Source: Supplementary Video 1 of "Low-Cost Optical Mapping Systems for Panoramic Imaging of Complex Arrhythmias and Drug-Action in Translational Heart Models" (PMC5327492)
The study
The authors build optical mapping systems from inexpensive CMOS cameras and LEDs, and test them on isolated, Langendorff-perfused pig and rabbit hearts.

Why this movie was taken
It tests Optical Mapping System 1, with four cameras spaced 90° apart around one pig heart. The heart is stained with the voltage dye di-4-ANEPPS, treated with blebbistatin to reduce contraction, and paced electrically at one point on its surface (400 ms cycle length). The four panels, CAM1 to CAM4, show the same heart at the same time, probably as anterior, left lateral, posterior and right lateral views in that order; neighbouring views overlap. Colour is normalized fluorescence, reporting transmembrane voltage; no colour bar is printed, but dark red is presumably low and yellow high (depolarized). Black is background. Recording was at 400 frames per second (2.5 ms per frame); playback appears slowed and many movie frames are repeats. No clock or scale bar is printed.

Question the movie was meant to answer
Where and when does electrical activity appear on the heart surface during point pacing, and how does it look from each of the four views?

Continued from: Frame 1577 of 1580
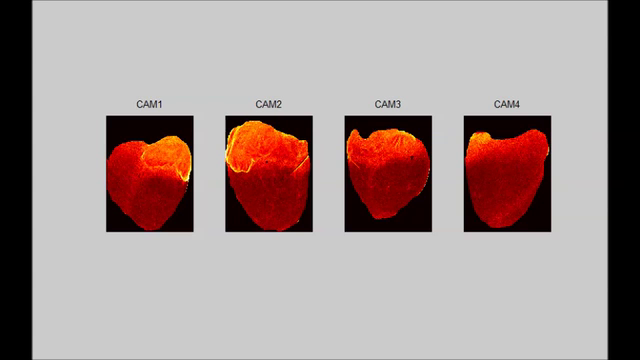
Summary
The ventricles act as one electrically coupled muscle sheet, in which depolarized myocytes drive their neighbours to sodium-channel threshold. Over five paced beats (about 2 s, taking one cycle as 400 ms), each wave begins at a posterolateral left ventricular focus. It covers most of the lateral wall by about 45 ms, with its anterior limb leading, wraps around both sides and the apex, and reaches the right ventricular base last, at roughly 95–115 ms. After a plateau, probably sustained by calcium current, the paced muscle starts to repolarize first, from about 200 ms, and is half recovered by about 227 ms. Recovery then follows much the same route, leaving the right ventricular base last, near rest at about 360–380 ms. Potassium currents probably drive it.

The atria stay at rest during ventricular activation, then fire from about 205 to 265 ms after each stimulus, from posterior left atrium to right atrium and left appendage. The tight locking indicates retrograde conduction, most likely slow and through the AV node. Atrial recovery runs into the next beat.

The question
The movie answers clearly where activity appears, and fairly well when. Ventricular activation starts at one focus in the basal left ventricle, seen in both CAM2 and CAM3 (frame 1). By frame 353 it fills most of CAM2's ventricle and has entered CAM1 and CAM3, while CAM4 remains at rest. CAM1 and CAM4 show the right ventricular base firing last (frames 406, 721 and 1036). Frame 849 shows atrial excitation as the paced site recovers; frame 1229 shows late ventricular recovery. Relative order is secure because it repeats five times, with local times varying by only a few milliseconds. No clock is shown, but the stated cycle length and the stated recording rate give the same time scale. Activity beneath the surface is not resolved.

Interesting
First, the atria follow every beat within about 2 ms and start in two posterior left atrial patches. In Supplementary Video 2, apparently of the same heart, the atria fire in the same order while the ventricles fibrillate, but at other, irregular intervals. A fixed atrial entry route fits both movies, although an atrial source is not excluded during fibrillation. The septum is hidden, so the AV node is inferred from the long delay; a slow accessory connection remains possible. His-bundle recording, AV nodal block and changed pacing rates would test it.

Second, the front's apparent speed nearly doubles after about 25–30 ms, it leaves a recurring notch, and CAM4's apical rim depolarizes within about 6 ms. Fibre layout, deeper muscle or Purkinje recruitment could explain this; in healthy pigs Purkinje cells were found in the mid-wall and subendocardium but not the epicardium (PMC6370232). The pattern is reliable, its cause uncertain. Compare pacing sites, record with transmural electrodes, ablate Purkinje tissue and map fibres by diffusion MRI.

Third, recovery largely repeats activation order because action potential duration at half height is nearly uniform, about 230–240 ms; the last myocytes to fire shorten theirs by only about 10 ms. The apical tip is an exception, at about 205–215 ms, though residual motion could contribute. Pace from the right ventricular base: if the recovery order reverses, activation sets it, and an early-recovering tip would remain if its action potential is truly shorter. Premature stimuli in the late region would show whether the gradient permits block or re-entry.

